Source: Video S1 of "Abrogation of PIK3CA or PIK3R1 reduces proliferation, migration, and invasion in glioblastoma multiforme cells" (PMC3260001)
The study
The authors use lentiviral shRNA to lower PIK3CA or PIK3R1, which encode the catalytic and regulatory subunits of class IA PI3K, in glioblastoma cell lines, and test proliferation, migration and invasion.

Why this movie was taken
It belongs to the migration assay. SKMG26 human glioblastoma cells were plated on fibronectin in 48-well plates and imaged from 48 h after plating, every 5 min for 24 h, at 37°C and 5% CO2 on an Olympus IX81. The file has 144 frames; whether it covers the whole 24 h is not stated. Single panel, transmitted light, no fluorescent marker. The coloured dots and lines are individual cell tracks drawn by hand with ImageJ Manual Tracking; colours only separate cells. No clock or scale bar.

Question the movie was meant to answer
How do individual SKMG26 cells move on fibronectin, how far and how fast?

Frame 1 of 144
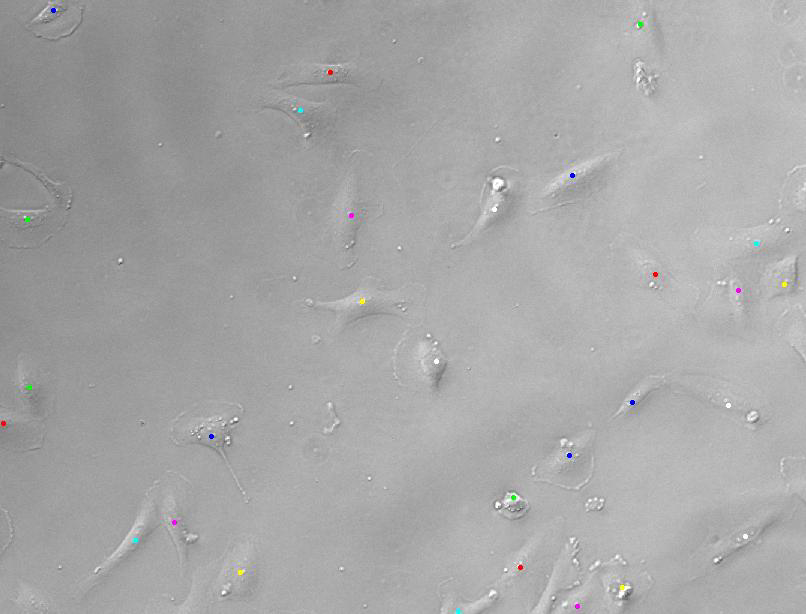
These SKMG26 glioblastoma cells have spread on fibronectin and polarised mostly as single cells, the state from which mesenchymal crawling starts. Many carry a broad, thin lamellipodium at one end and a narrow tail at the other; the clearest, in the close-up, has a fan-shaped front, a granule-rich body and a long, thin process behind, probably a retraction fibre still anchored to the matrix. Others are spindle-shaped with two tapered ends, so their direction is not yet decided, and one compact, rounded cell low in the field could be entering mitosis, dying or poorly attached.

In migrating cells generally, integrins bind fibronectin and signal through FAK, Src and PI3K. Class IA PI3K makes PIP3 at the membrane, which helps activate Rac and Arp2/3-driven actin growth at the front, while RhoA and myosin II pull the rear free. The experiment asks how far this crawling depends on the p110α and p85α subunits; whether these cells are untreated or depleted is unsettled.

Cells are sparse, with open matrix between them and only a few contacts, so tracks should mostly reflect each cell's own motility. Each tracked cell has only its starting mark, so shape suggests possible directions but speed and persistence are still unknown.

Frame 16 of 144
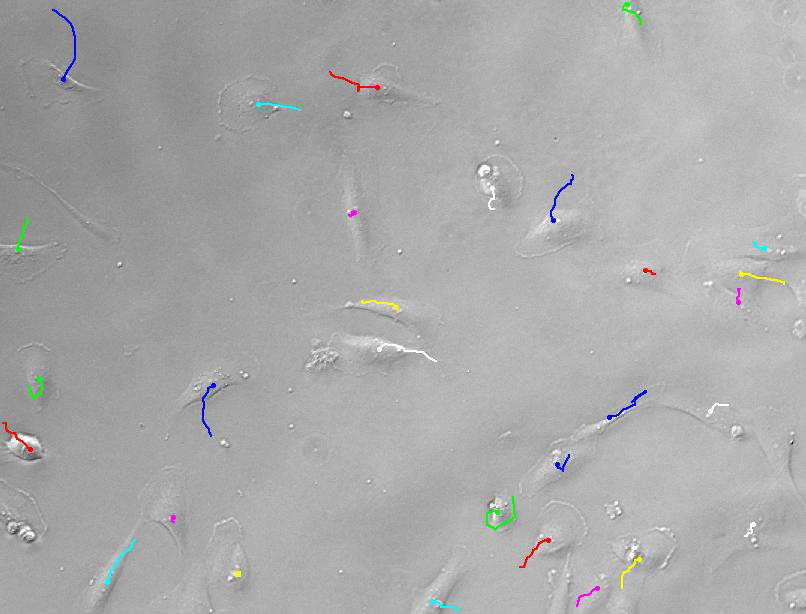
The cells are crawling individually with very different persistence, so polarity, not just the ability to move, separates them over these 15 frames. The cell near the upper left corner advances more than a body width behind a thin lamellipodium, while the upright spindle near the centre barely moves, probably because its two ends balance. The neighbouring spindle breaks that tie: its lamellipodium widens along one flank and the body turns toward it.

Rear release shapes the rhythm. The fan-shaped cell loses its long tail early, then moves on and reshapes. The upper pair separates in opposite directions; one cell stays stretched until its trailing process withdraws and its body shifts forward, consistent with myosin II contraction and adhesion release. Their separation could be contact inhibition or chance.

The compact cell wanders in a loop without dividing, making mitosis less likely. A left-edge cell has newly rounded up, possibly entering mitosis or detaching.

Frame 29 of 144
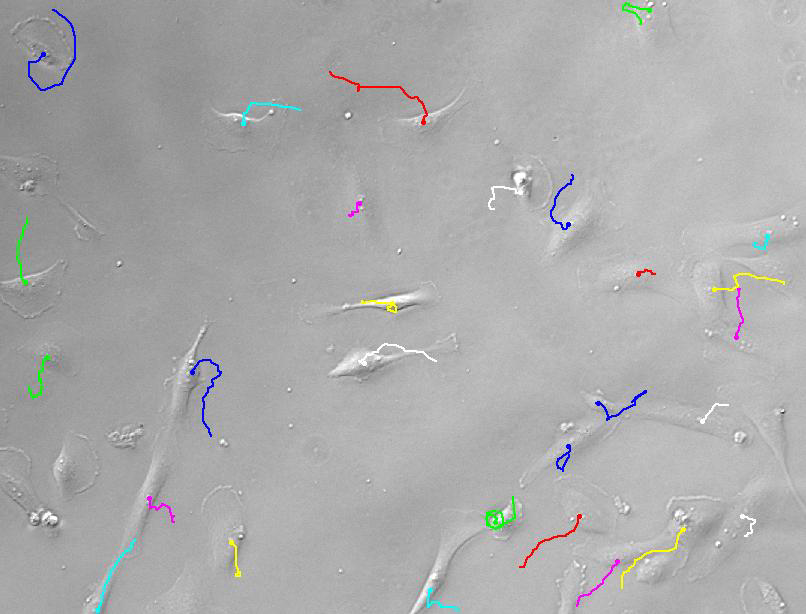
The rounded left-edge cell was in mitosis, not detaching: two bright round bodies appear within two frames, and by about eight frames after the split a flattened daughter with a broad lamellipodium crawls nearby. Its track ends at division, so it records only this cell's movement before mitosis.

Elsewhere, cells mostly change direction by moving their front. The upper-left cell hooks back almost in a U-turn. Both members of the separated upper pair become crescents and build new lamellipodia on the same side, roughly perpendicular to their earlier paths; one first compacts after pulling in its tail. The central spindle forks into two leading protrusions, then retracts one and narrows. This competition fits local Rac activity and limited actin and membrane resources, though no signalling is visible.

Contacts now matter more than I suggested. Lower-left cells stretch into an end-to-end strand, and another extends a process to the compact cell, which still circles in place.

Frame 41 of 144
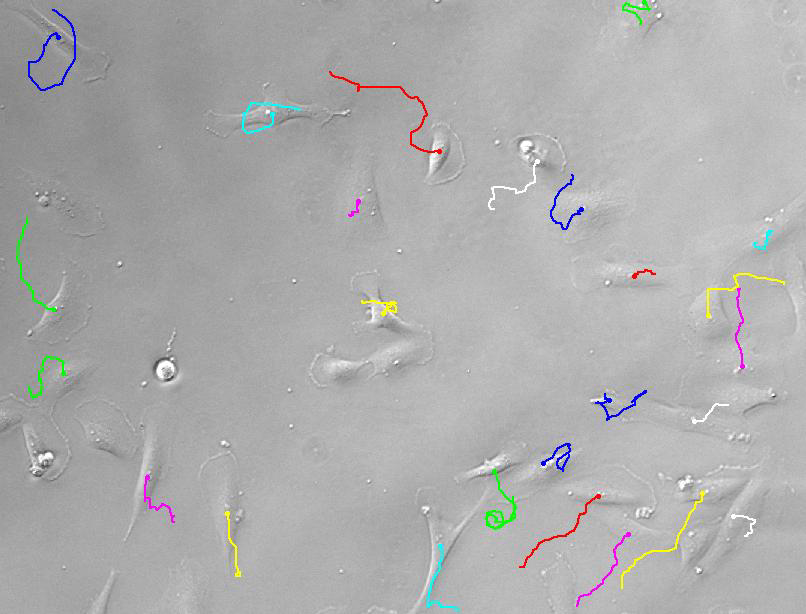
The second spindle in the centre pauses crawling to divide. It pulls in its body, rounds up with one thin process still anchored, splits into two round daughters, then respreads them with fresh lamellipodia, all in about ten frames. The daughters separate roughly along the old long axis, consistent with retained adhesions and retraction fibres guiding the mitotic spindle, as proposed in other cells [PMC7614879]. Rounding to splitting takes only two or three sampled time points, fast for mitosis if frames are truly 5 min apart.

The upper cell of the left strand pulls away from its partner and rounds, leaving a beaded retraction fibre; it is probably entering mitosis. Its track also stops, and the strand proves temporary.

Elsewhere, polarity is rebuilt rather than lost. The first central spindle withdraws its long ends and protrudes from its flanks, with little net movement. One upper cell loops back and becomes two-ended, while the other releases its tail, then advances and turns. The compact cell finally elongates and leaves its circling path.

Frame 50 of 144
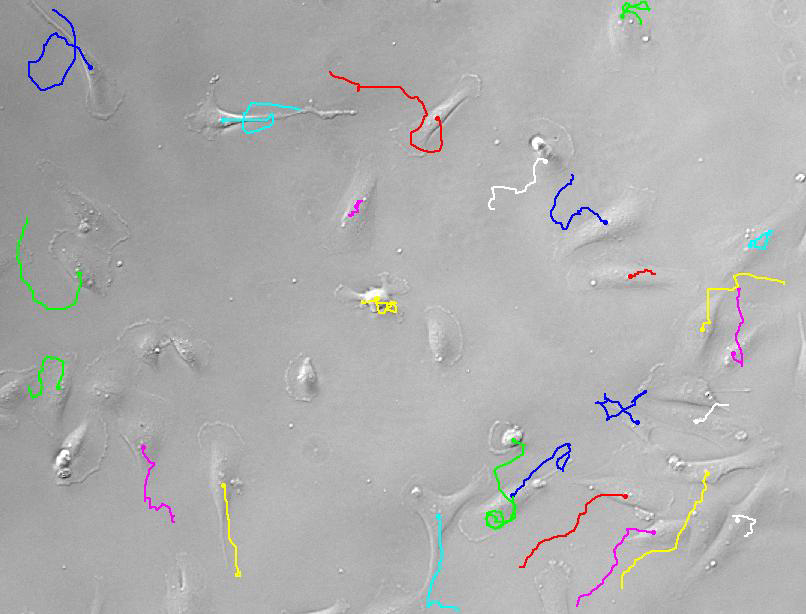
The rounded cell near the left strand was indeed in mitosis. It stays round for about six frames; then small blebs and a first thin lamellipodium appear as it leaves the rounded state, and within two more frames two flattened daughters sit side by side, edging apart with a bright point between them, possibly the midbody. Such blebs are typical of late mitosis, when the contractile cortex is under high pressure.

The central daughters lose their last visible link and move well apart, each under its own lamellipodium. Opposed crawling probably helps break the bridge, as traction does in other cells, though abscission itself is not resolvable.

Among tracked cells, turning costs net distance. The left-edge cell completes a U-turn, retracting its tail as its new front meets a neighbour, and the upper-left cell reverses across its own path. A left-strand spindle instead broadens into a fan and advances steadily. The first central spindle contracts into a bright, many-pointed body and stays put; the compact cell travels, then rounds again beneath a thin lamellipodium.

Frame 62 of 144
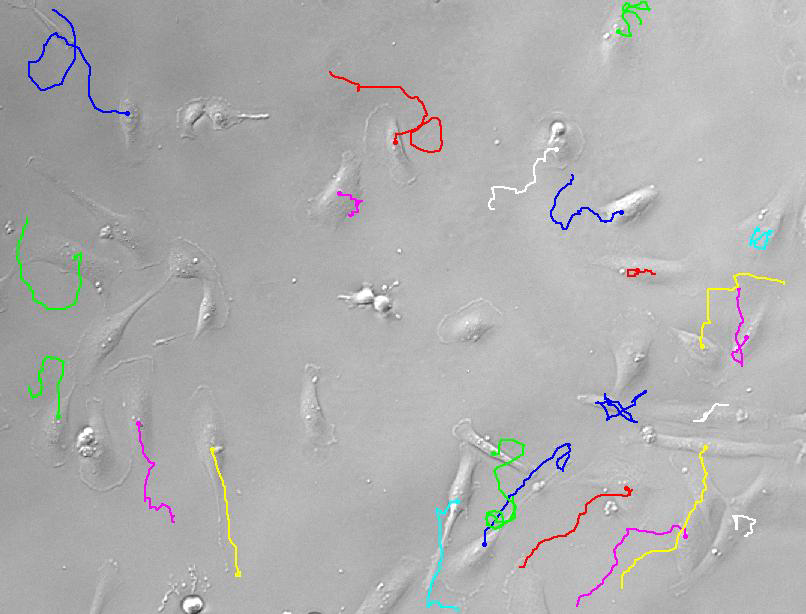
Two tracked cells stop crawling to divide, so mitosis again interrupts the migration record. The upper two-ended cell pulls in its long tail, rounds with a beaded retraction fibre still anchored, splits, and respreads as two flattened daughters. The first central spindle rounds a little more slowly, then pinches into two, so its earlier contraction was probably the run-up to mitosis rather than just failed polarity. A cell at the lower edge also rounds amid beaded fibres and may be next.

The upper cell goes from spread to split within four frames, only 20 min at 5 min per frame. In other human cancer lines mitosis averages about 30 min (A549) to nearly an hour (HeLa) [PMC3180452], so 10 min per frame, which would also make 144 frames fit 24 h, is more plausible.

Among the migrating cells, the upper looping cell finally releases its tail, then advances sideways behind a crescent lamellipodium. The compact cell elongates into a spindle again, showing that its rounding was reversible. The left-strand daughters travel while still touching as a neighbour stretches toward them.

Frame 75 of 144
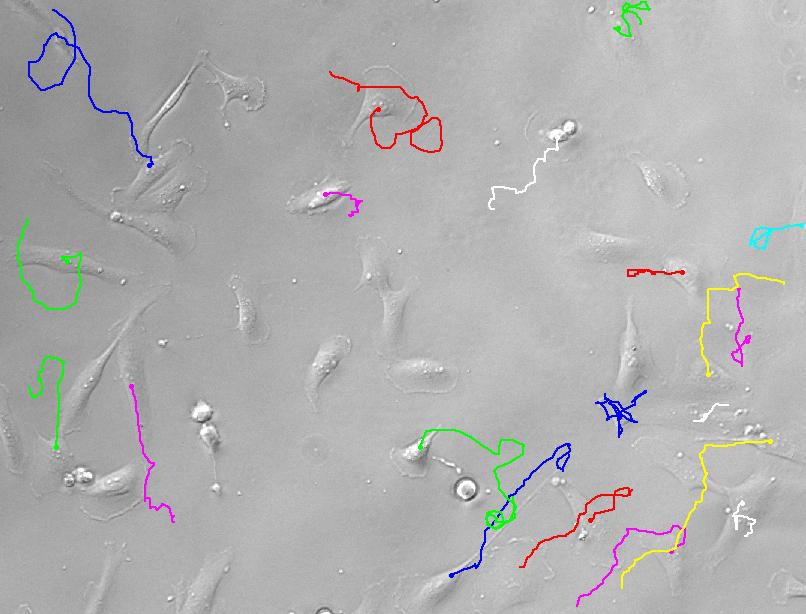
Division again claims actively migrating cells. The crawler below the granule-bearing upper cell rounds, pinches into two and respreads as flattened daughters within about seven frames. The left-hand cell that had held a straight course with a long tail is still crawling until shortly before it rounds, then splits along its old axis with a thin fibre still anchored. The cell beside the formerly compact one also rounds, leaving a beaded fibre, but stays single for at least four frames, so mitotic timing varies; it may be arrested or simply slower. All three tracks end, which biases the motility record toward interphase.

The lower-edge cell stays round only about four frames, then respreads along its beaded fibres. That fits a complete mitosis with a daughter beyond the edge of the field, but no split is visible.

Among crawlers, the centre daughters elongate while still touching. One meets a neighbour, which then edges off behind a crescent lamellipodium, perhaps contact inhibition. The formerly compact cell pulls in its old end and makes another sustained, directed run, so weak early displacement did not reflect a fixed inability to migrate.

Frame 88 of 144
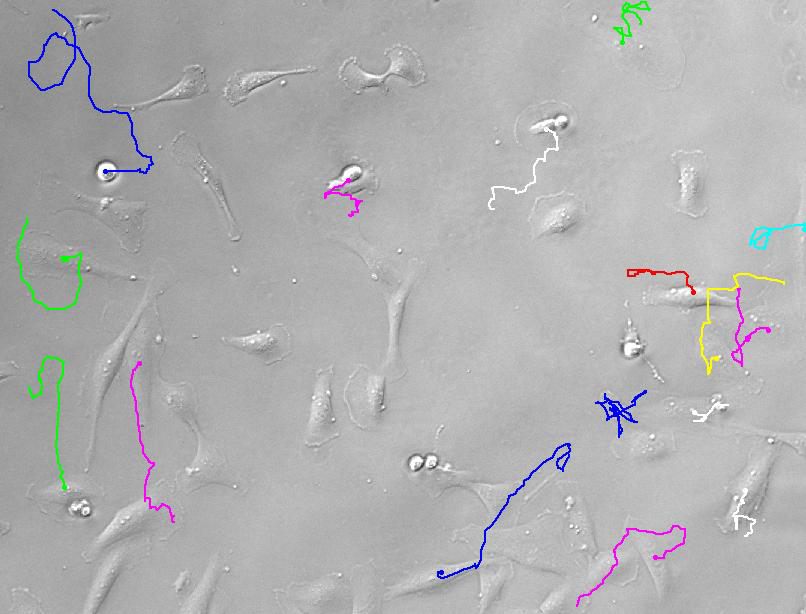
Mitosis now ends more of the migration record: three more tracked cells divide. The upper looping cell is still spread at frame 81, round by 83 and split by 85; its daughters already form outward-facing lamellipodia while a narrow bridge joins them. The formerly compact cell rounds and becomes two round bodies, and a lower-right cell divides and respreads with blebbing edges. An untracked spindle on the right also rounds by 84 and splits by 87. The upper-left cell has rounded up, probably to divide too. The slow-rounding cell beside the formerly compact one split by frame 77, so it was delayed, not arrested.

In the close-up, the left-hand daughters flatten quickly but remain linked by a thin bridge about 11 frames later, so respreading outpaces visible separation. Opposed crawling probably stretches the bridge, but abscission may await its own machinery.

A nearby crawler shows rear release gating direction: it drags a lengthening tail behind its fan-shaped front, loses it between frames 84 and 86, compacts, then protrudes sideways. Losing that anchor probably freed it to turn.

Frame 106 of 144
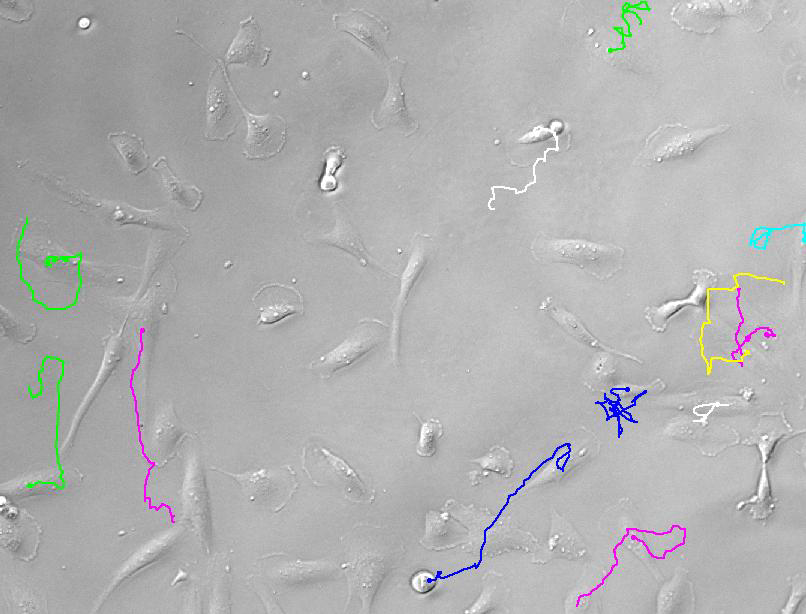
Mitosis takes over three more tracked cells, and the time spent round varies. The central cell rounds by frame 94, later with a retraction fibre still attached, stays round through frame 102, then elongates and pinches along roughly that fibre's axis, with one daughter already blebbing by frame 106. The right-hand cell is round by 97 and split by 103. The lower-right spindle shortens gradually but goes from rounding to two bodies in about three frames. The longer stay may reflect slower chromosome alignment, but chromosomes are not resolved. The tracked crawler near the lower edge has now rounded, probably entering mitosis.

The upper-left cell did divide. Its daughters respread by 94, four frames after the split, but stay in contact until about 98 and are apart by 102; Rac-type protrusion therefore probably resumes soon after cortical tension falls, ahead of separation. The new lower-right pair pulls apart on a narrow bridge.

In interphase, a neighbouring spindle loses its tail and travels on behind its broad front, while the central fan-shaped cell mainly swings its lamellipodium around, gaining little distance. The left-hand strand cell keeps a steady, straight course.

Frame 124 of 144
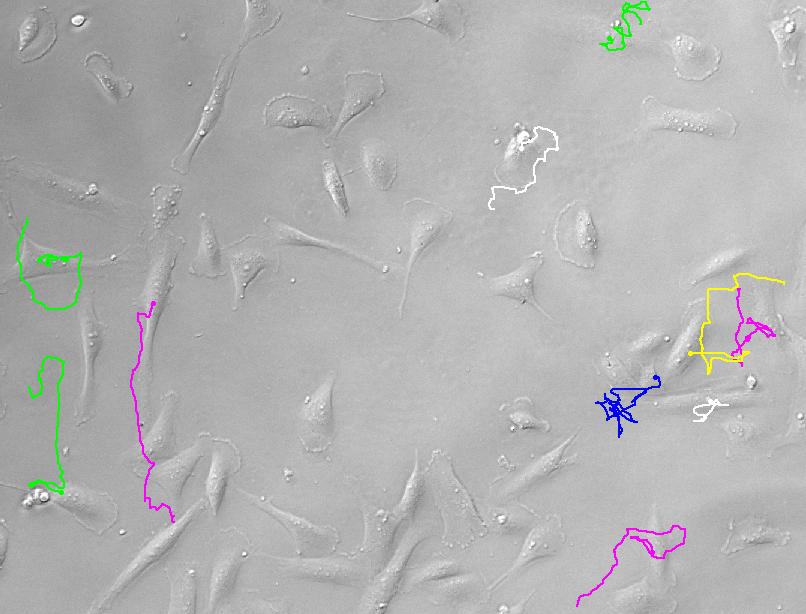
Mitosis still takes cells out of migration, but among the crawlers this stretch is about rebuilding polarity. The rounded lower cell did divide: by frame 109 it is two blebbing daughters, and its track has ended. Beside the left strand, an untracked spindle contracts by 109, is two round bodies by 112 and has flattened daughters by 115. Integrin adhesion and actin protrusion therefore return quickly, probably as mitotic cortical tension falls.

The left-hand spindle first thins and releases its long tail, leaving a fragment behind. It compacts, then extends a broad-tipped process back toward its former rear, so tail release can precede reversal as well as forward travel. The lower-left tracked cell also builds a lamellipodium opposite its previous front and doubles back; the bright bodies beside it may be apoptotic debris.

The steady left-hand strand cell stalls where it overlaps other cells, then narrows and moves off at an angle, suggesting that contact interrupted its persistence.

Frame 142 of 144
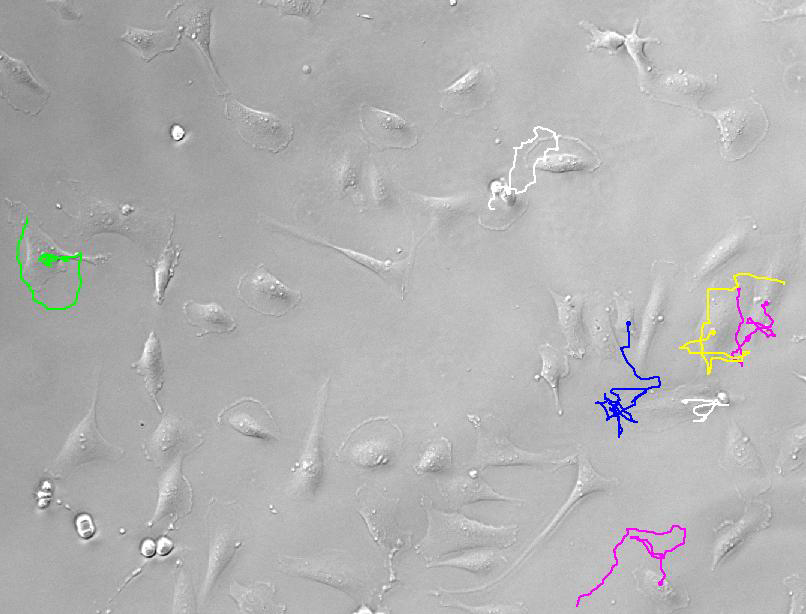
Mitosis claims the steady left-hand strand cell, so its earlier stall may have been partly pre-mitotic slowing rather than only the contact effect I suggested. It draws in its front by frame 133, is round by 136 on a long anchored tail, and has split along that axis by 139. By 142 one daughter has respread along the line of the old tail, probably using retained integrin anchors as a track.

The upper-right tracked cell goes from attached at 136 to two round bodies at 139 and spiky, respreading daughters at 142. The lower-left tracked cell rounds, and a nearby untracked cell rounds and splits.

A left-hand spindle reverses without dividing: its trailing end becomes a lamellipodium by 130–133 while its former front narrows, consistent with Rac activity relocating. On the right, a cell long confined to a tangled path finally makes a directed run beside aligned neighbours. Low displacement can therefore reflect unstable polarity, not inability to crawl.

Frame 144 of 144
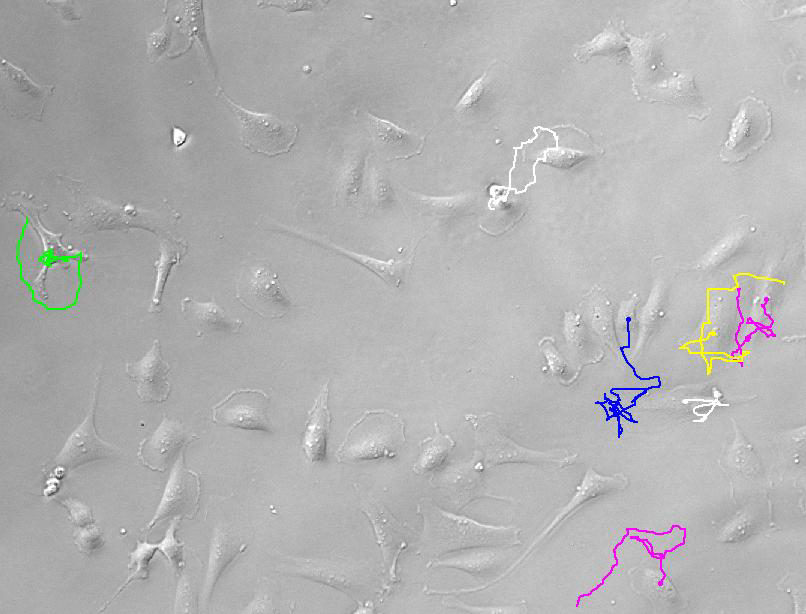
The last two steps show how fast the mitotic programme reverses. The rounded lower-left tracked cell goes from a single oval with a bar-like centre, probably anaphase, to two round bodies at frame 143, and by 144 its daughters are already flattening while still touching. The neighbouring pair turns from smooth spheres into spiky, adherent daughters, still joined. Completing this in 10 min would be remarkable, so it favours a longer frame interval.

Rear release and repolarisation continue alongside. The lower daughter of the divided strand cell loses its thin lower process, then builds a lamellipodium at that end, so it takes up its own polarity within a few frames of birth. The upper-right fan-shaped cell detaches its long tail and compacts into an oval. A long-tailed cell pulls in its broad front and shortens, while the left-edge tracked cell withdraws its spread sheet to narrow arms. Either could be pre-mitotic or reversing.

Only seven of the 29 tracks survive to the end, several tangled, so across this movie division and unstable polarity, as well as crawling speed, shape measured displacement. PI3K's contribution needs the matched knockdown movies.

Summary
SKMG26 cells crawl on fibronectin mostly as single mesenchymal cells, cycling through front protrusion, rear release and repolarisation. Known biology assigns these steps to Rac/Arp2/3-driven actin, integrin adhesion and RhoA/myosin II contraction; none is labelled here. I give elapsed times for 5 min and 10 min intervals. Two things favour 10 min: many cells go from round to split in two or three frames, and 19 of 29 tracked cells divide during the movie, which would mean a cell cycle of only about 15 h at 5 min but about 30 h at 10 min.

By frame 41 (3.3 or 6.7 h), some cells had run more than a body length while others stayed nearly in place. Cells turned by moving their lamellipodium, and tail loss preceded both advances and reversals. From about frame 16, cells also shortened, rounded on retraction fibres, split and respread, usually within a few frames but with up to about ten frames spent round. Divisions recurred through frame 144 (11.9 or 23.8 h), leaving more cells and more contacts. Of 29 tracks, 19 stopped at division, three left the field and seven remained. Division, contact and unstable polarity, as well as crawling speed, therefore shaped displacement.

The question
The movie answers this partly. Individual cells move intermittently, with widely varying persistence. The upper-left cell looped, lay roughly two to three body lengths from its start by frame 75, and divided at about frame 90; the once-compact cell made late directed runs (within frames 29–75). The granule-bearing upper cell travelled out about 110 pixels but ended only about 13 pixels from its origin at frame 144, so path length and net distance differ greatly. The tangled cell right of centre barely progressed until after frame 106, then ran.

Absolute distance and speed cannot be given without a scale bar and a certain frame interval. Hand tracking and division-shortened tracks add uncertainty. Because the condition is unidentified and unmatched, PI3K's role is not tested.

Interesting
1. Division ends most tracks, including those of active crawlers. Faster-cycling conditions could therefore yield shorter tracks, confounding proliferation with migration. The paper's other movies make this concrete: three lose most of their tracks by frame 144, as here (10–20% survive), but two sparse ones keep about 70–75%. Their conditions are unlabelled, and I did not count what ended tracks in them. I am confident about the track loss, but unsure how much it biases the results. Test: compare speed over equal interphase windows, follow daughters, and repeat with a brief cell-cycle block.

2. Several cells divide along an anchored tail, and one daughter respreads along that line (frames 133–142). In other cells, retraction fibres guide spindle position and daughter respreading, giving a memory of interphase shape [PMC7614879]; here they may carry the mother's polarity through mitosis. I am moderately sure of the alignment but not of its cause. Test: image integrin and spindle markers, cut fibres by laser, and compare fibronectin micropatterns.

3. Tail release often precedes a turn or reversal (frames 84–88 and 107–124), so rear adhesion may stabilise direction as well as limit speed. My confidence is low to moderate, since other cells turn by moving the front first. Test: sever tails by laser, follow a Rac or PIP3 biosensor, and compare low-dose myosin II inhibition with PI3K knockdown.

